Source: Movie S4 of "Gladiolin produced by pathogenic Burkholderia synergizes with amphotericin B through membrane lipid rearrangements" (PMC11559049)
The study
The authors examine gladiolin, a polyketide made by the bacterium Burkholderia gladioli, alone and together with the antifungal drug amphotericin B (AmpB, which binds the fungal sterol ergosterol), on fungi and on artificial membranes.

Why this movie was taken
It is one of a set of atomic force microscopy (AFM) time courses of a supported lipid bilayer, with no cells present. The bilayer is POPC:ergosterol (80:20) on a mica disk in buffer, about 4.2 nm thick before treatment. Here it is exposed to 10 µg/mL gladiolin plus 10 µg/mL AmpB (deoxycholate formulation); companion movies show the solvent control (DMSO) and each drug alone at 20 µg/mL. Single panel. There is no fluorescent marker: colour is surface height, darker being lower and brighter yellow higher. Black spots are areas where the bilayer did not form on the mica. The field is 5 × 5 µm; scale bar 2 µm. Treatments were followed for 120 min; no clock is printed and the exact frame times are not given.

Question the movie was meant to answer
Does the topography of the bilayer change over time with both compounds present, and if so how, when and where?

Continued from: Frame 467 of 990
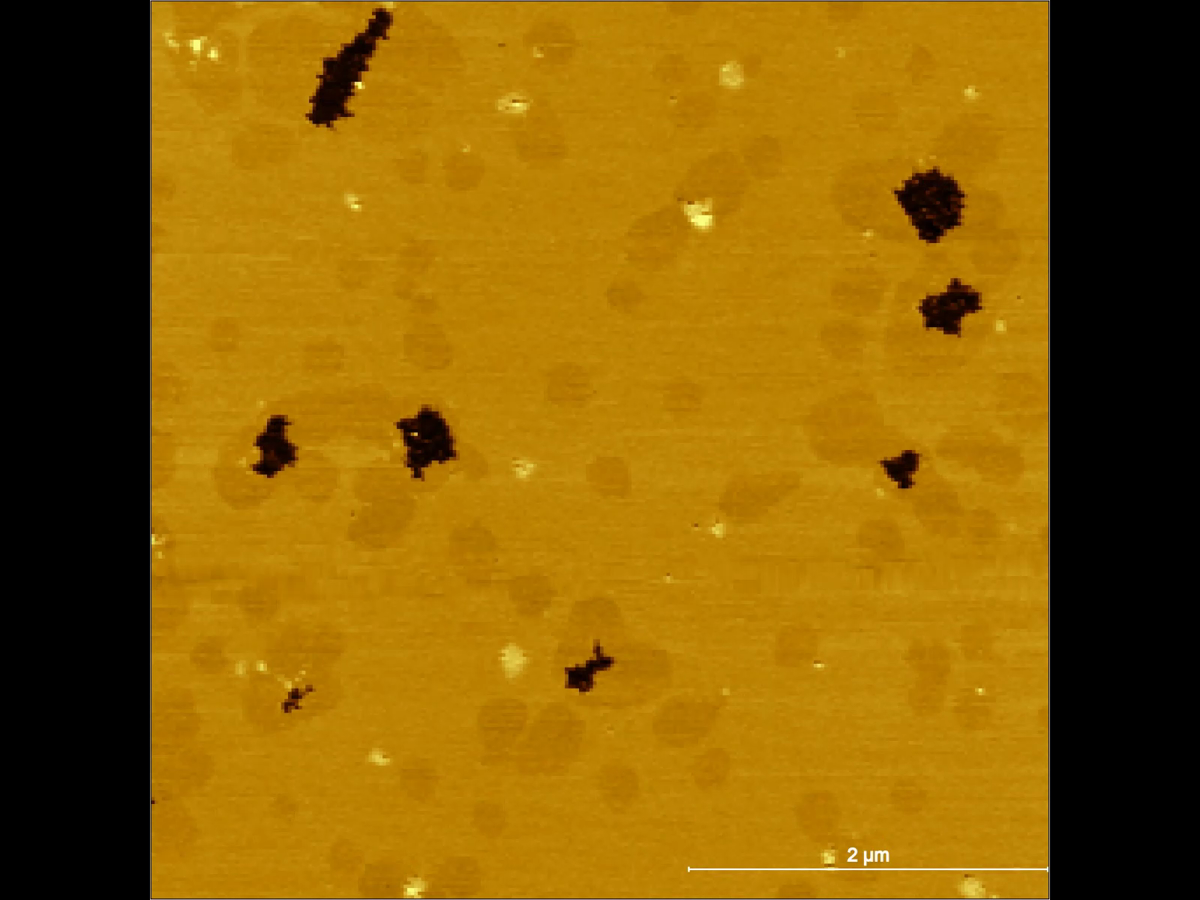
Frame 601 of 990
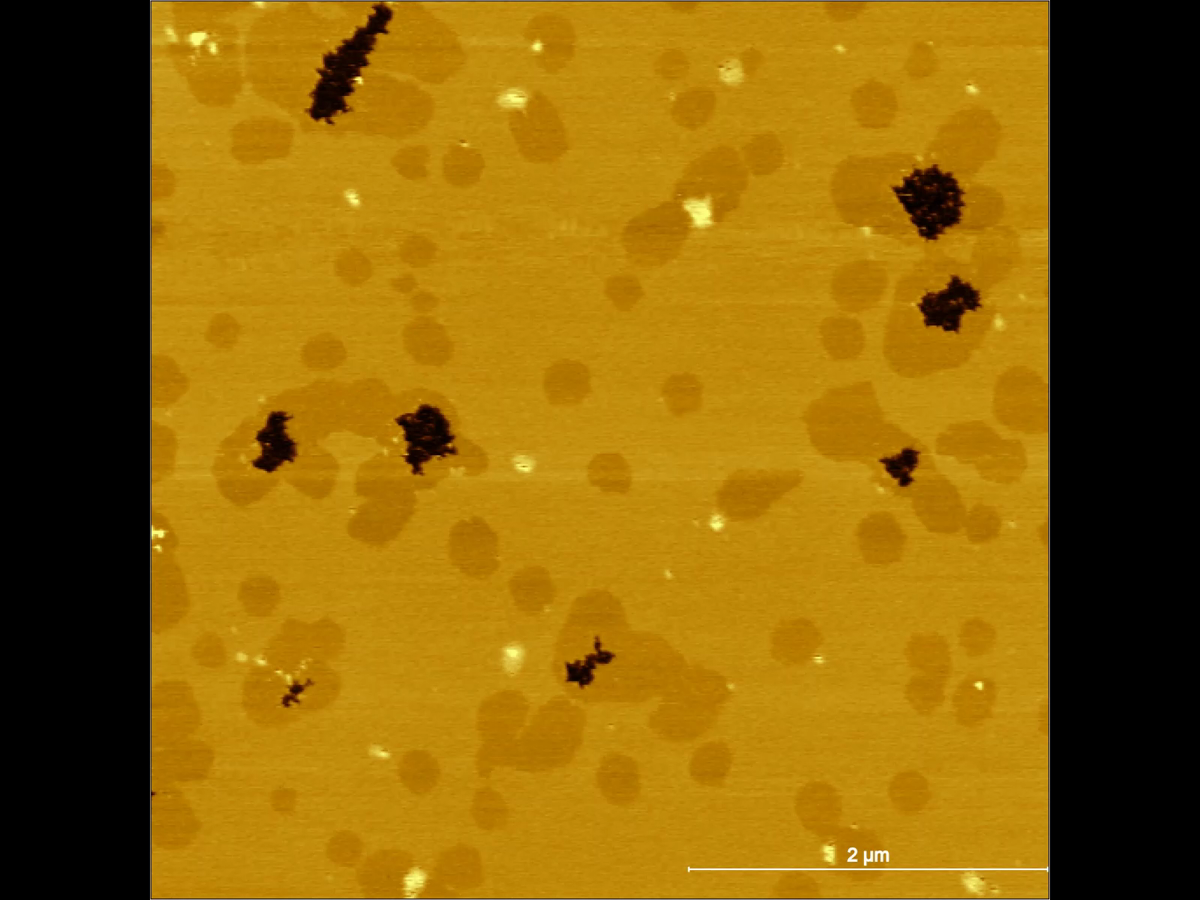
The membrane approaches a slow, nearly stationary state: gap outlines barely change, and most isolated low domains keep their size and position. Growth continues mainly through local spreading and joining near gaps. The domain beside the lower central gap extends until it connects with its neighbour, and the touching pair below broadens its junction. Drug uptake may be nearing saturation, or accessible ergosterol may be running low where domains formed.

The domains become distinct partway through, but background contrast shifts across the whole field at the same time, so this probably reflects scanning conditions rather than sudden thinning.

Small domains persist beside large ones, and narrow strips of higher membrane still separate neighbours around the long gap. Exchange and boundary relaxation therefore appear slow, fitting stiff lipid or weak line tension; excluded sterol or drug aggregates could also stabilise the strips. With no new deep holes, the response remains lateral remodelling rather than visible dissolution, though nanometre-scale pores could escape detection.

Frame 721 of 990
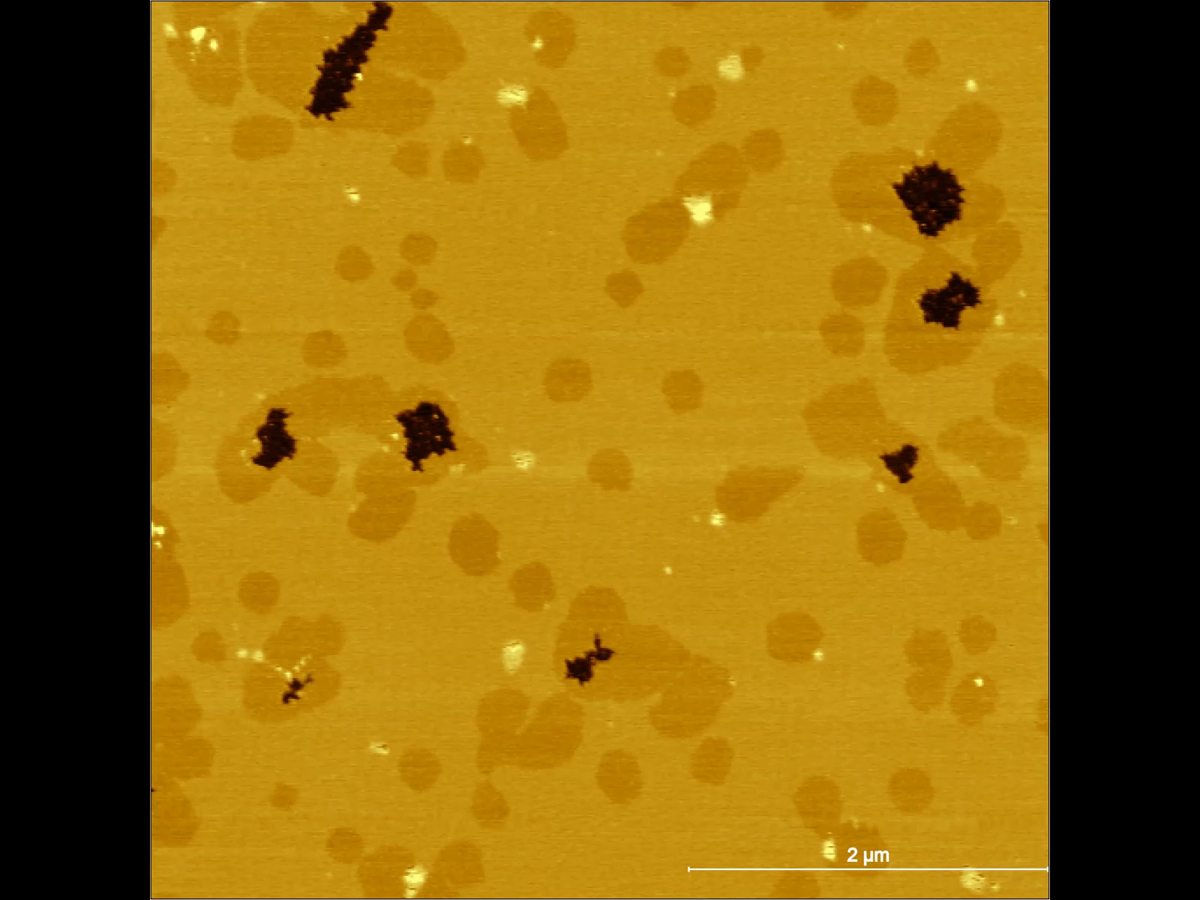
The membrane has settled into a nearly stationary state. The gaps keep their ragged outlines, the low domains keep their size and neighbours, and the changes in domain contrast come and go with the whole background. The growth and joining of domains seen earlier has therefore stalled at this resolution, probably because drug uptake or the supply of accessible ergosterol has levelled off.

The lack of coarsening is informative. The three tiny domains in the upper left-centre survive alongside much larger ones, and thin strips of higher membrane still separate the domains around the long gap. In a freely exchanging fluid, line tension would tend to shrink small domains, erase such strips and round the spiky rims. This supports slow lipid exchange or weak line tension, perhaps with drug–sterol material pinning the edges, so the pattern may be arrested rather than at equilibrium. No new deep holes or spreading deposits appear, so visible dissolution remains unsupported.

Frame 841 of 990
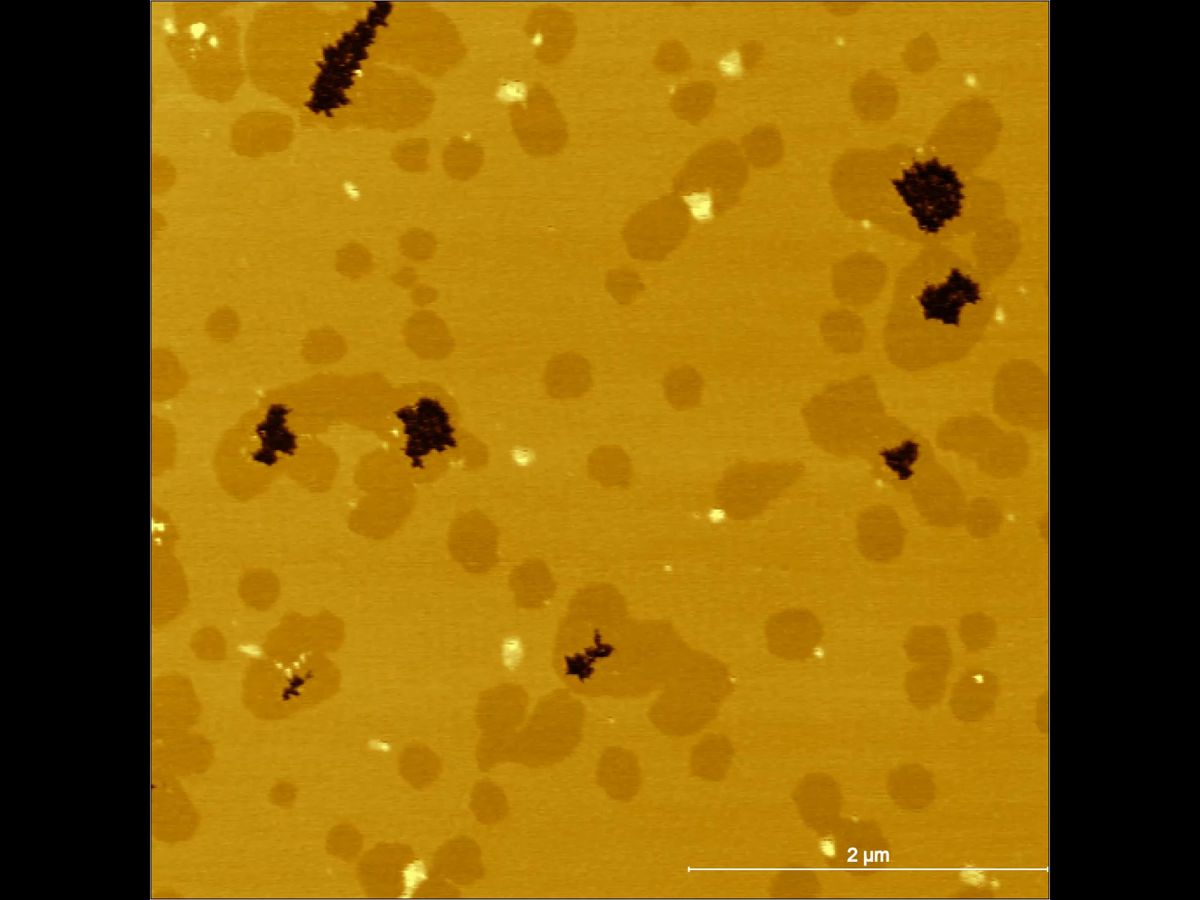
The membrane stays in its remodelled, nearly stationary state: gaps, low domains and the narrow strips between them keep their arrangement, and domain area rises by no more than a few per cent, so any further uptake or conversion of lipid is very slow.

This persistence helps separate two explanations I had left open. If boundaries were merely soft in a freely flowing sheet, weak line tension should let them wander from scan to scan. Instead, the same ragged gap rims and elongated domains recur, and the three tiny domains survive, which favours slow lipid movement or pinning, perhaps by drug–sterol complexes or contact with mica.

The larger raised deposits also neither spread nor multiply. The one clear change is beside the smallest lower-left gap, where two neighbouring specks become a single elongated deposit between one scan and the next and then stay that way. They were probably loosely held material pushed together by the tip, though two soft aggregates fusing would look the same. Continued ergosterol extraction into surface aggregates is therefore not visible, although aggregates released into the buffer would be missed.

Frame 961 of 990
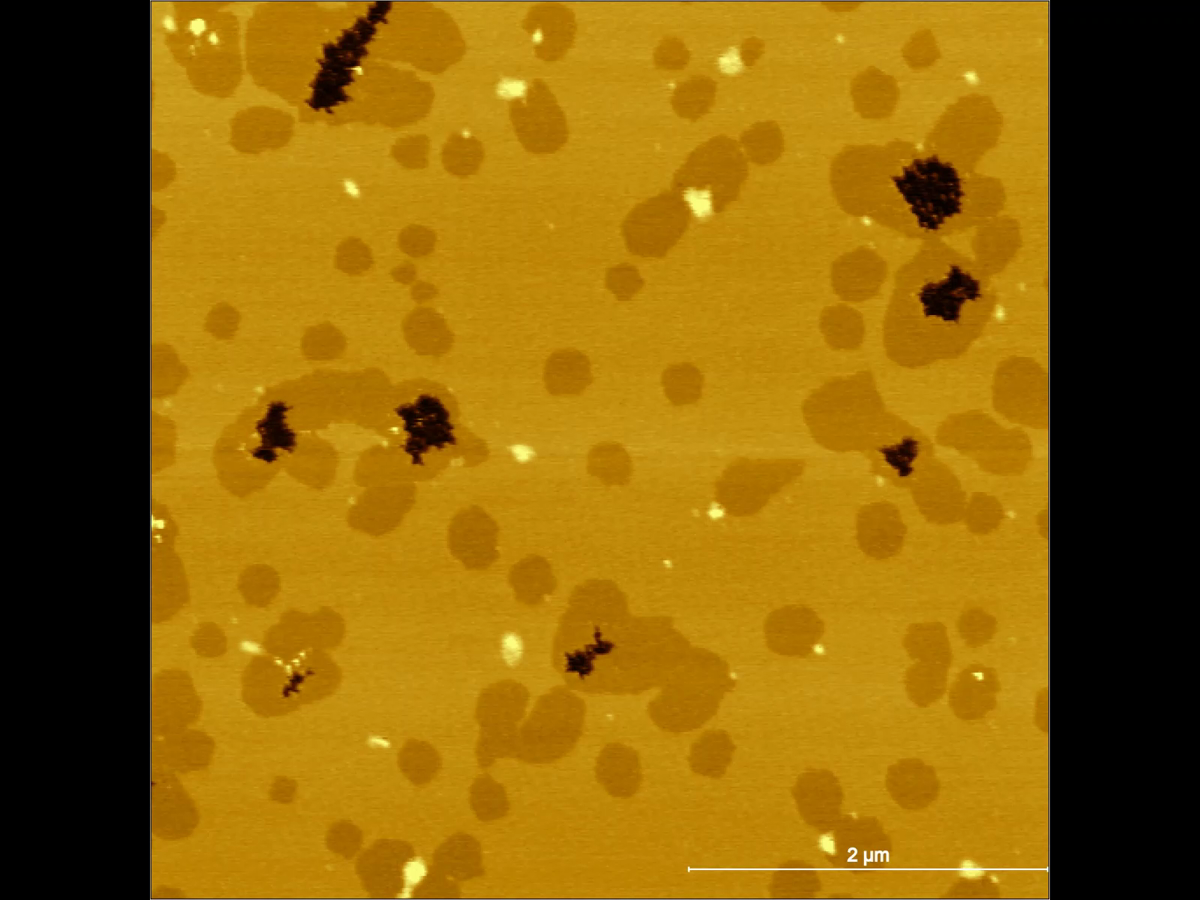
The membrane holds the state it had reached: over this interval the bare gaps neither close nor widen, the low domains keep their neighbours and gain at most a few per cent in area, and the raised deposits do not spread. The domains do look steadily darker against the sheet, which could mean slow further thinning, but the height scale may differ between scans. Open gaps still offer room for expansion, so the near-halt probably means that drug insertion has almost saturated or run short of accessible ergosterol, or that pinned rims resist further advance.

The three tiny domains and the narrow strips of higher membrane persist again, supporting an arrested pattern with slow lipid exchange.

Across the whole treatment, the sheet first sealed small gaps, leaving raised patches, then developed shallow low domains and covered more mica with that low phase before stalling. This is lasting lateral remodelling, without visible dissolution. The companion series help with the cause: the DMSO control and gladiolin alone show gaps shrinking, more with gladiolin, but no low domains, whereas AmpB alone at twice this dose produces similar low domains and raised patches, only late in its series. AmpB or its deoxycholate carrier therefore suffices for the domains; gladiolin may hasten them, but a deoxycholate control and timed replicates are needed.

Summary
A POPC:ergosterol bilayer on mica has no metabolism, so its remodelling comes from lipids, drugs, the deoxycholate carrier or scanning. No clock is printed, so I use frame numbers. Before the treatment card (frame 77) the sheet was nearly level, with smooth gaps over about 8.5% of the field, and only the tiniest had sealed. By the first treated scan (frame 121) five more small gaps had sealed, those within the field leaving raised patches, and bare area had fallen to about 7%. It held there until about frame 211, while faint low domains appeared (about 197); these became distinct by 271. The gaps then narrowed quickly, to about 3% by frame 347, their rims turned jagged, and most of the newly covered mica carried low phase. Domains grew and joined until about frame 601. The pattern then nearly held to 961, with bare area near 2% and isolated domains gaining at most about a tenth. Drug insertion probably added area and created thinner or softer lipid, then slowed as uptake saturated, accessible ergosterol ran short or edges became pinned.

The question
Yes, the topography changes. Compared with frame 1, frame 121 shows small gaps sealed and raised patches in their place; frames 271–347 show gaps closing faster and shallow low domains across the sheet; frame 601 shows these enlarged and joined, most extensively around gaps, and frame 961 shows almost the same pattern. Visible dissolution or new deep holes do not occur.

The movie answers when (by frame order), where and how, but not why. The companion series narrow the cause. With DMSO, bare area falls only from about 8.8 to 6.8% of the field, and with gladiolin alone from 4.0 to 1.7%; neither shows low domains. AmpB alone at 20 µg/mL produces similar domains and raised patches, first around its 17th treated scan against about the 6th here. AmpB or its carrier is thus enough for the domains, and gladiolin may add area and hasten them. Scan intervals may differ, each condition is one field, and deoxycholate alone was not shown, so synergy is suggested rather than proven.

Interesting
1. The large persistent raised patches mark former gaps (frames 1, 121, 347), and AmpB alone gives the same; many smaller specks do not match gaps. Closing bilayer may trap lipid or drug, or new membrane may collect aggregates. The match in position is firm, but the composition is unknown. Nanoscale infrared mapping, or labelled AmpB and sterol, could identify it.

2. New membrane switches type: gaps closing before about frame 227 leave mostly raised bilayer, whereas the area closed between frames 271 and 467 is mostly low phase, several times its share elsewhere. The spreading front may be drug-altered lipid, or low domains may nucleate at edges and push inward. I am sure of the switch and unsure of the cause. Thinning is also a guess, since neutron work on POPC–ergosterol found that AmpB extracts ergosterol without significantly changing average thickness (PMC7762259). Gap-free and ergosterol-free bilayers and force mapping of both phases would help.

3. Smooth rims become ragged and stay so, while tiny domains survive beside large ones (frames 601–961). This suggests slow lipid movement or pinning, perhaps by drug–sterol complexes, with moderate confidence. Photobleaching recovery of labelled lipid would test mobility; washout, fresh drug or warming would show whether the pattern is arrested or limited by supply.

